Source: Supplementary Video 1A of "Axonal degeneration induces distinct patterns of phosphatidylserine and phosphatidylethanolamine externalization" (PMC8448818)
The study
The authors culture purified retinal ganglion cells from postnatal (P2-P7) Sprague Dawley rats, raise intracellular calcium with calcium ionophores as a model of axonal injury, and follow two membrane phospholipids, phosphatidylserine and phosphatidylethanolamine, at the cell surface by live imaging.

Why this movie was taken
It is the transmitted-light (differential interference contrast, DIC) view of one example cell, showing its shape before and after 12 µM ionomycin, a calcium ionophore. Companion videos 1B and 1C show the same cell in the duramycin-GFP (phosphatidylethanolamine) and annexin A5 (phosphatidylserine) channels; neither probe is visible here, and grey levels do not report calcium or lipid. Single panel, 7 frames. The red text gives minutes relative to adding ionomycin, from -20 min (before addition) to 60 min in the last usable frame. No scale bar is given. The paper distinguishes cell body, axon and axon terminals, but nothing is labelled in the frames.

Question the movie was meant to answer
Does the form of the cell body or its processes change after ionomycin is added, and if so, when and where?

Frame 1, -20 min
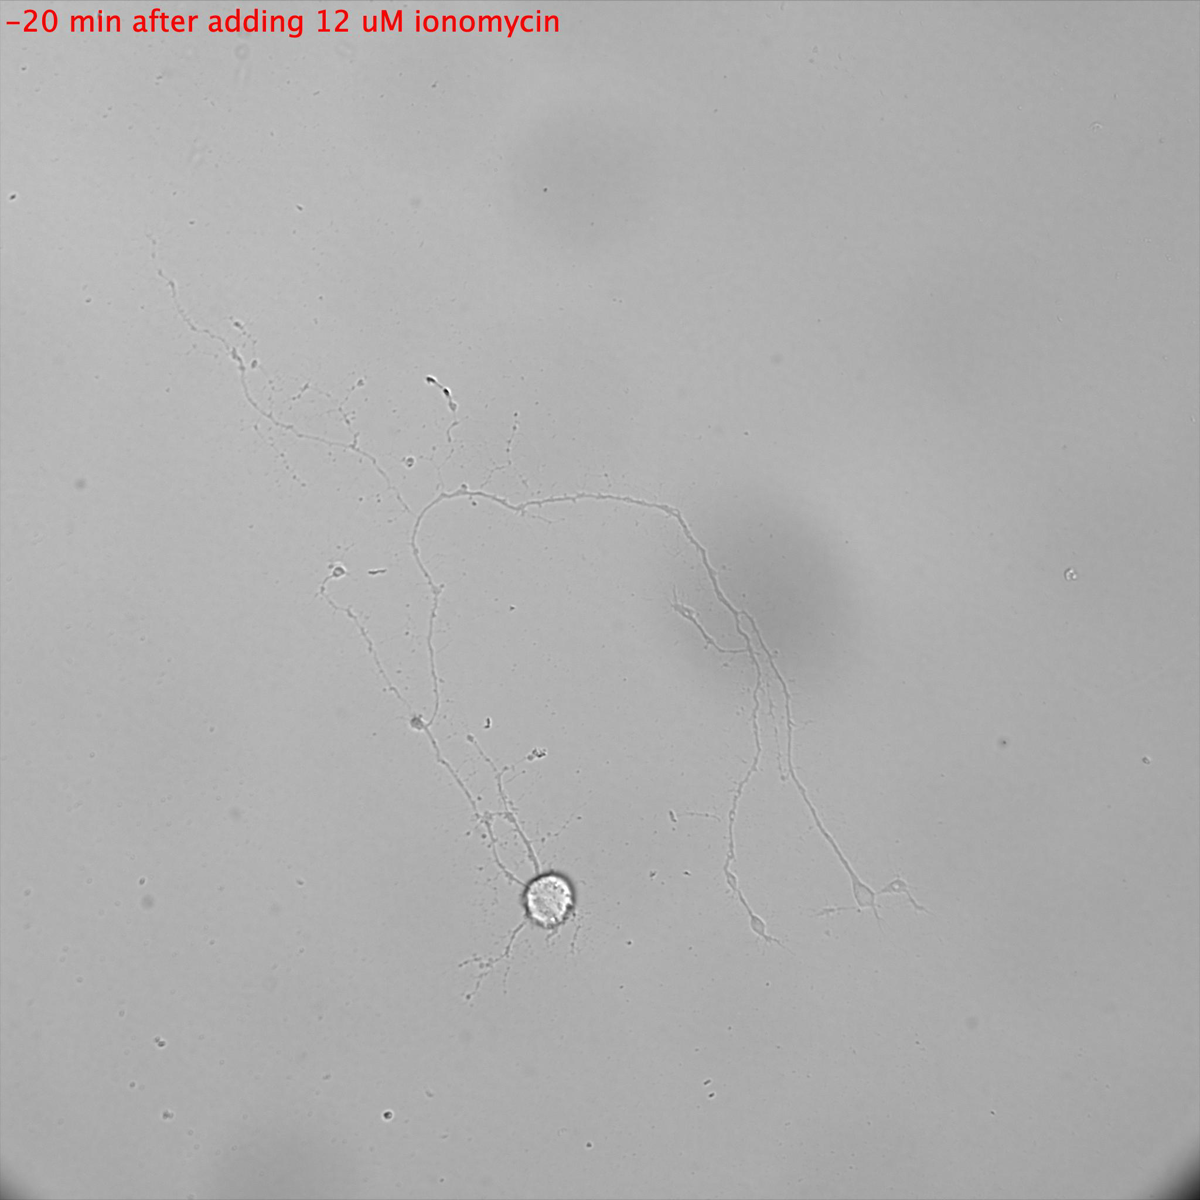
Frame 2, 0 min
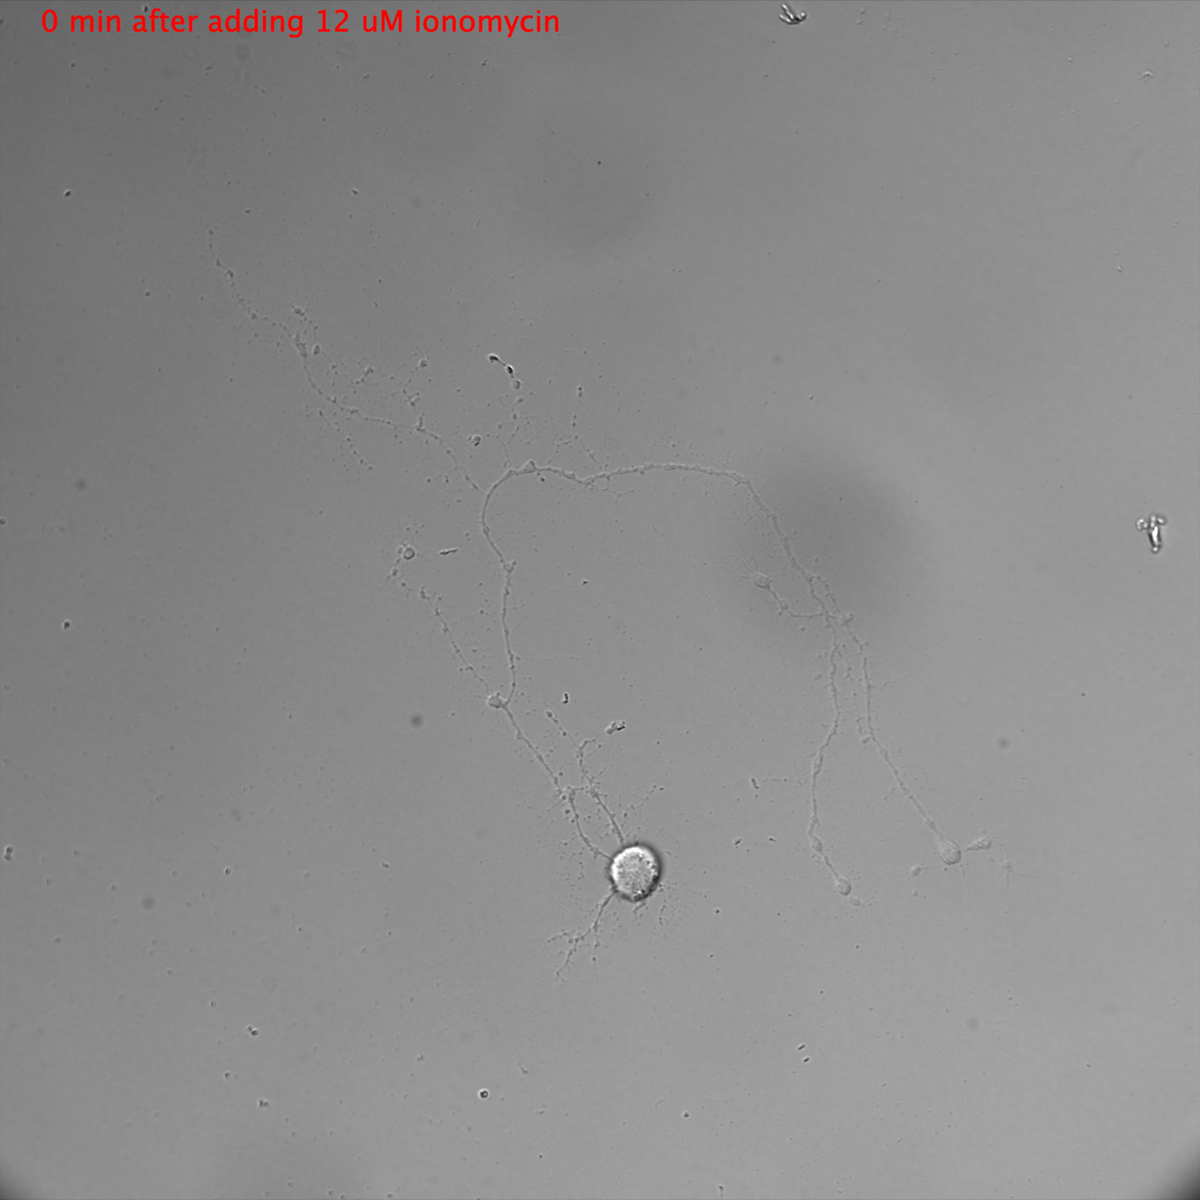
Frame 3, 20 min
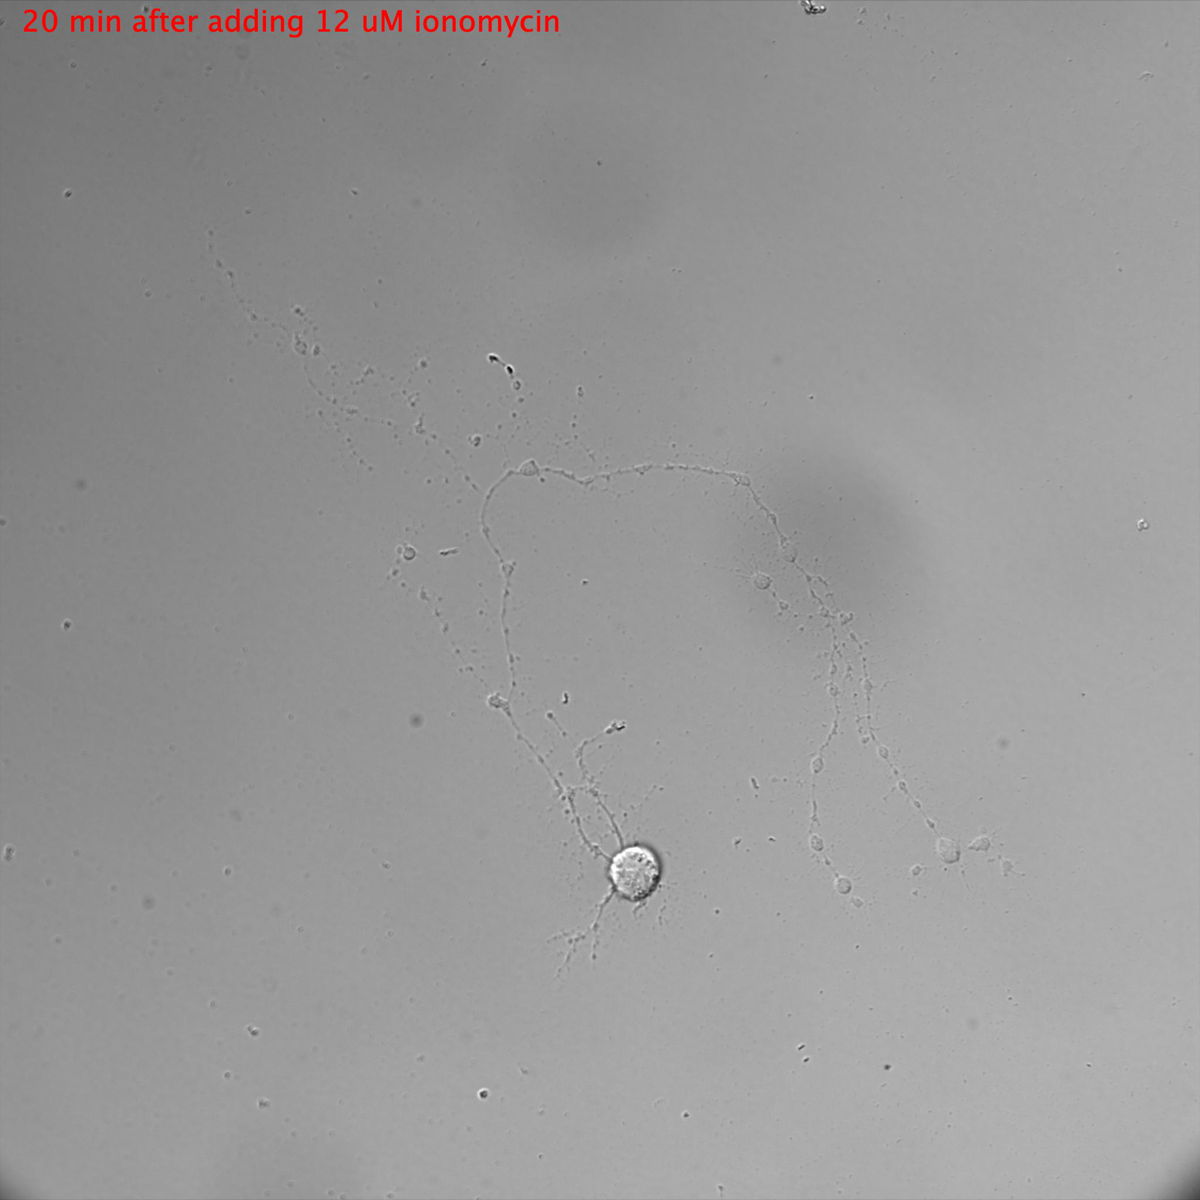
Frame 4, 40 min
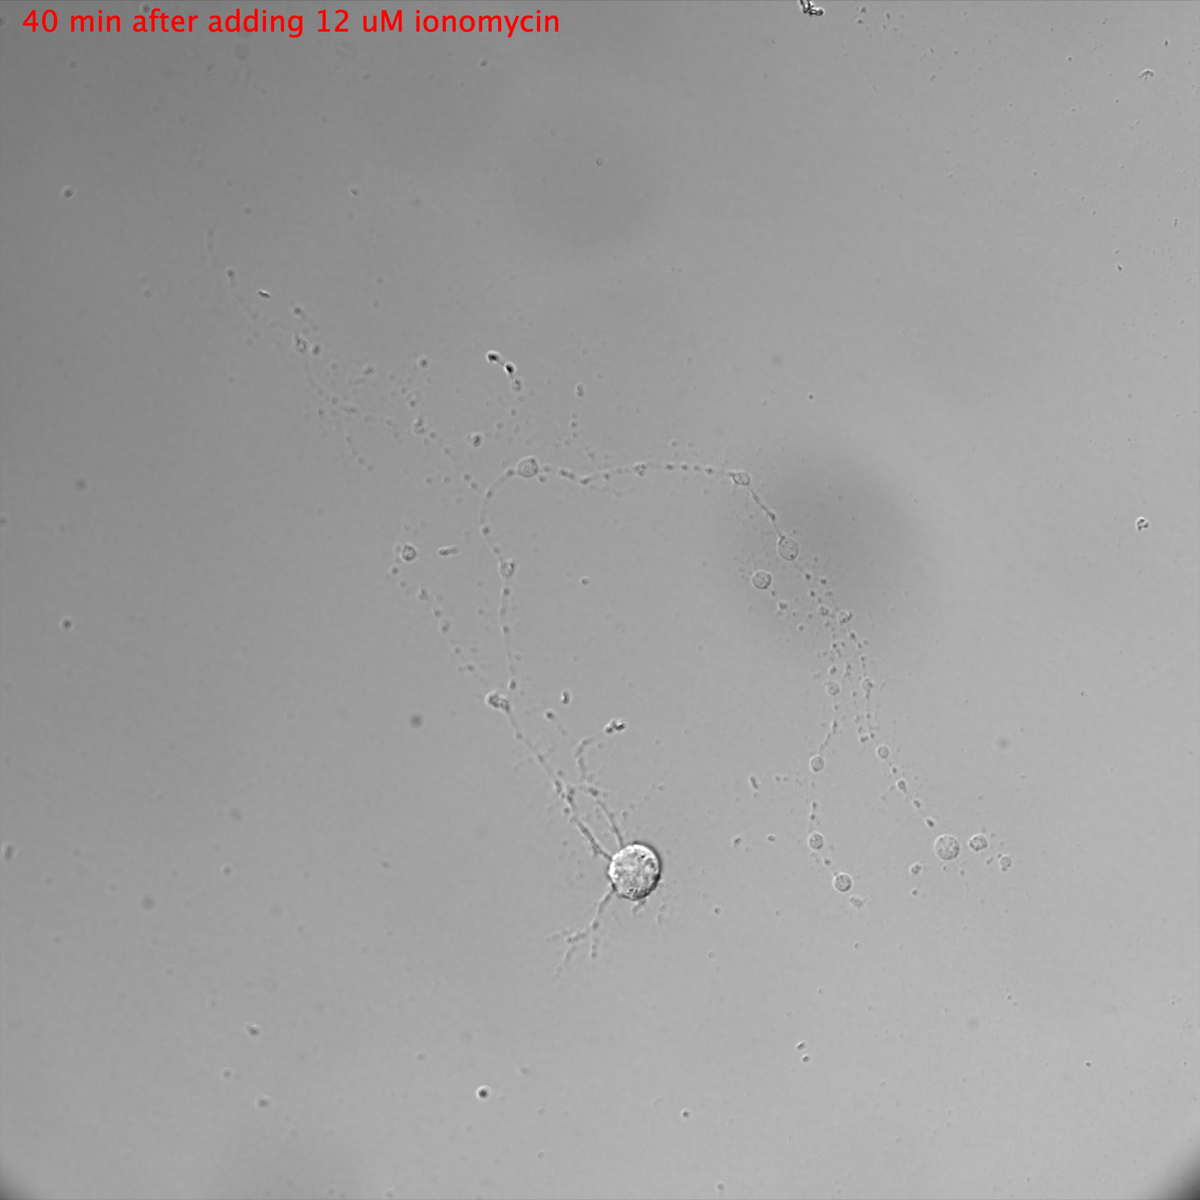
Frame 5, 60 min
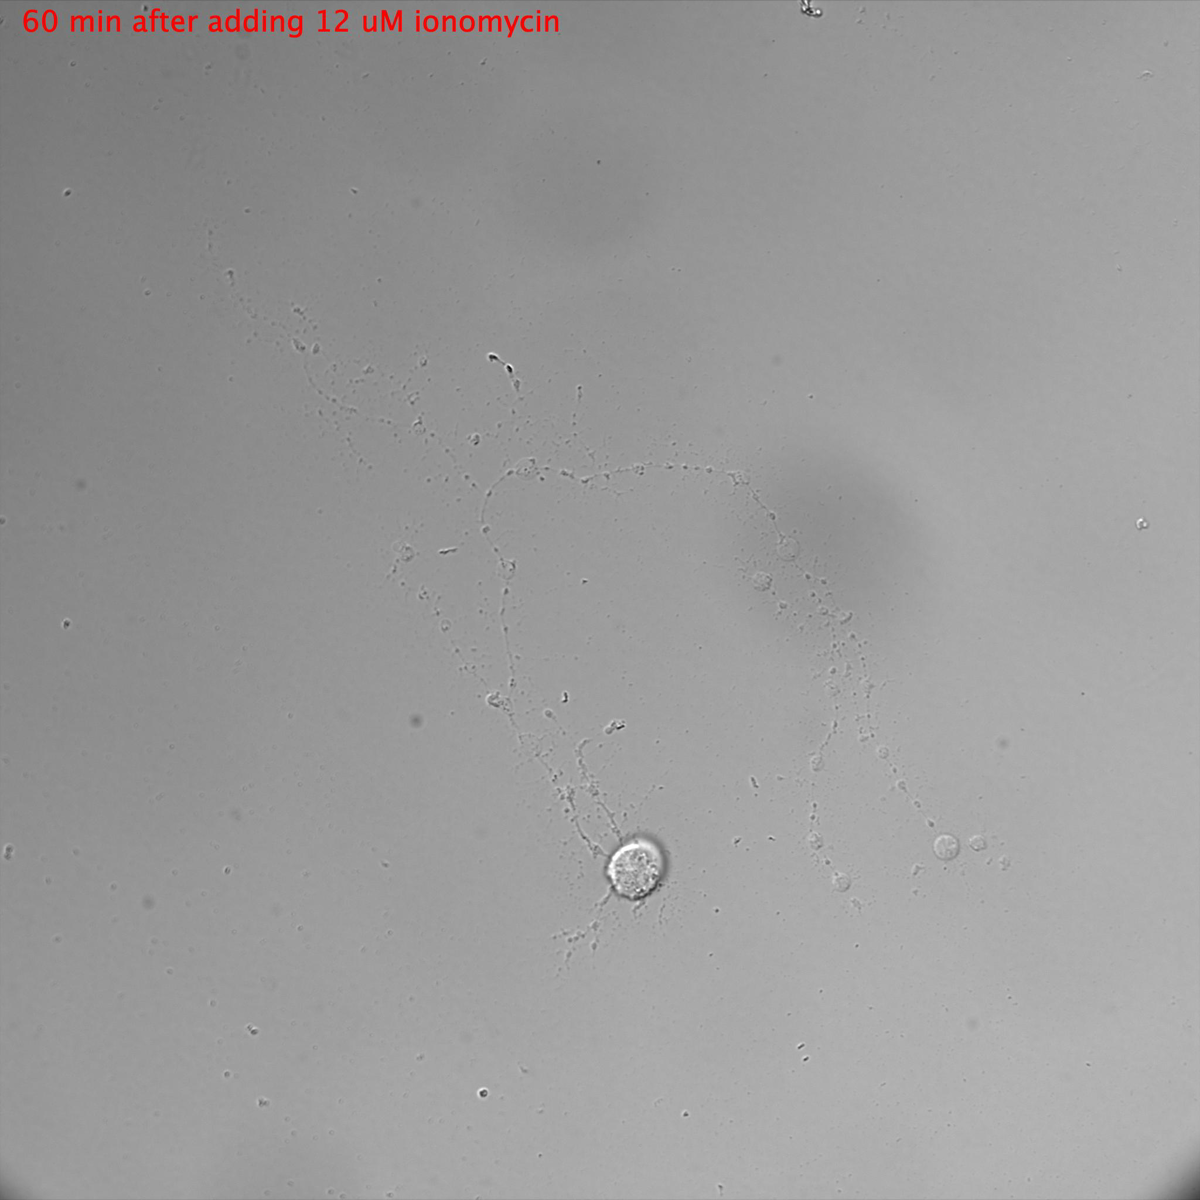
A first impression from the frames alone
Axon endings round into bulbs before shaft beading, while keeping their filopodial fringe. Seen: between -20 and 0 min the flared, growth-cone-like endings become rounded bulbs at the same distance from the soma. Fine hairs persist, the soma is unchanged and the main axon is still continuous. Established: raised calcium can collapse growth cones, usually with loss of protrusions or retraction. Rounding that spares the fringe looks different. Inference: the endings may swell or lose their internal microtubule and organelle framework before filopodial actin or adhesion fails. The interval spans drug addition, so handling or spontaneous change is not excluded.

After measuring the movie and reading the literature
Some axon tips round before main shaft beads
In one cultured retinal nerve cell, the two main far axon tips became shorter and rounder in the interval ending when a calcium-raising drug was added, and obvious beading of the main axon was seen 20 minutes later; whether the drug caused the rounding could not be tested.

What could not be tested comes first. There is one cell, one interval, no control movie, and no actin, microtubule or calcium label. The two companion movies show the same cell. Cause and mechanism are therefore open.

What is seen: after registration on debris, the two main distal endings shorten and round between -20 and 0 min by aspect ratio (1.29 to 1.16 and 1.43 to 1.18), as does a small spur (1.40 to 1.06). The side-branch ending rounds by eye, but its contour does not show this. Across all six measured sites the result is mixed: aspect ratio falls in three and rises in three, and circularity rises in only two. Both main endings later become near-spheres.

The reader suggested swelling. Footprint falls in four of six sites and rises in two in this interval, then grows in five of six by 80 min. Height is unknown.

The fringe is not clearly spared or lost. Contrast along five of five leading processes drops, but all remain above background, four partly recover at 20 min, and the shaft controls drop as well. Breaks are visible by eye at two tips. Thin rays change from 2 to 3, 2 to 3 and 3 to 1, too few for a trend; filopodia and retraction fibres cannot be told apart.

Order: obvious main-shaft beading appears at 20 min, but shaft variation already rises in seven of seven segments at 0 min, an index inflated by lower contrast. Outer axon segments lose DIC contrast while debris does not, yet the pattern is not monotonic and partly reverses at 20 min, so local focus or tilt is possible. I no longer claim a thinning gradient.

Cause: Fig 1B puts ionophore at t=0, with the delay to the 0 min frame not stated, and the dish rotated in this interval. The authors saw no morphology change from medium handling, and 3 of 26 control cells blebbed.

The paper largely covers this: Fig 2F-H show ten blebs rounding on average over the same interval. It also finds terminal blebs later than branchpoint blebs, against tips-first as a rule. Early growth cone collapse before fragmentation is known from trophic withdrawal and axotomy. What is left is a narrow single-cell example, most likely early ionophore blebbing (about 0.55). Fast imaging with a vehicle control would decide.

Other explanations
1) Handling, medium change or probe exposure, about 0.25. For: rotation in exactly this interval; PS background 9 to 18; Fig 2C has roughly 8% of blebs by 0 min (read by eye). Against: authors report no morphology change after medium handling; only 3/26 control cells bleb. Neither scores growth-cone shape. Test not possible here.
2) Focus, tilt or DIC-direction effect, about 0.1 for the rounding and considerably more likely for the contrast loss. For: background 175 to 140; contrast partly returns at 20 min; low-ratio segments share a diagonal. Against: debris contrast kept (n=22), diagonal dendrites keep .85-.94; but that debris lies away from the axon, so local tilt is not excluded.
3) Spontaneous growth-cone remodelling, about 0.1. For: one earlier frame only, so no baseline motion. Against: several endings change together.
4) Reader's swelling with filopodial actin or adhesion spared: swelling is not supported for 4 of 6 sites (footprint falls), is compatible with 2 of 6 (side, proximal left); the actin and adhesion part is untested.

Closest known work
Nearest opened: PMC5812996 (passages): growth cone collapse starts almost at once after trophic withdrawal, minimum area within 30 min, before fragmentation, with active filopodia; medium removal and re-addition had no effect on collapse. Same: endings change before shafts break down. Differs: DRG, trophic withdrawal or axotomy; no ionophore.
PMC8448818 (source, opened): plots average bleb rounding across the same interval.
PMC7508847 (passages): calcium-rich spheroids grow and rupture before degeneration, Rho/actin dependent; injured sympathetic axons.
PMC6214901 (opened, word search gave no match; abstract seen): PS exposure can be decoupled from degeneration.
PMC5955587: abstract only. PMC5394899: not available.
Left as new: only that, in one RGC around ionophore addition, main endings round before obvious main-shaft beading.

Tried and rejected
Gradient-mask segmentation merged bulbs with shaft and fringe, dropped. Translation-only registration failed for frame 1, replaced by a similarity fit. Withdrawn from my first draft: a distal-to-proximal gradient of shaft thinning (not monotonic, partly reverses at 20 min) and loss of leading processes as a measured general result (all 5 still above background, 4 of 5 recover partly, shaft controls fall too). Not supported: swelling by 0 min in 4 of 6 sites. PS values come from display-scaled video with soma saturation: timing qualitative only. Ten searches found no ionophore and growth-cone shape paper beyond the source; open papers only.

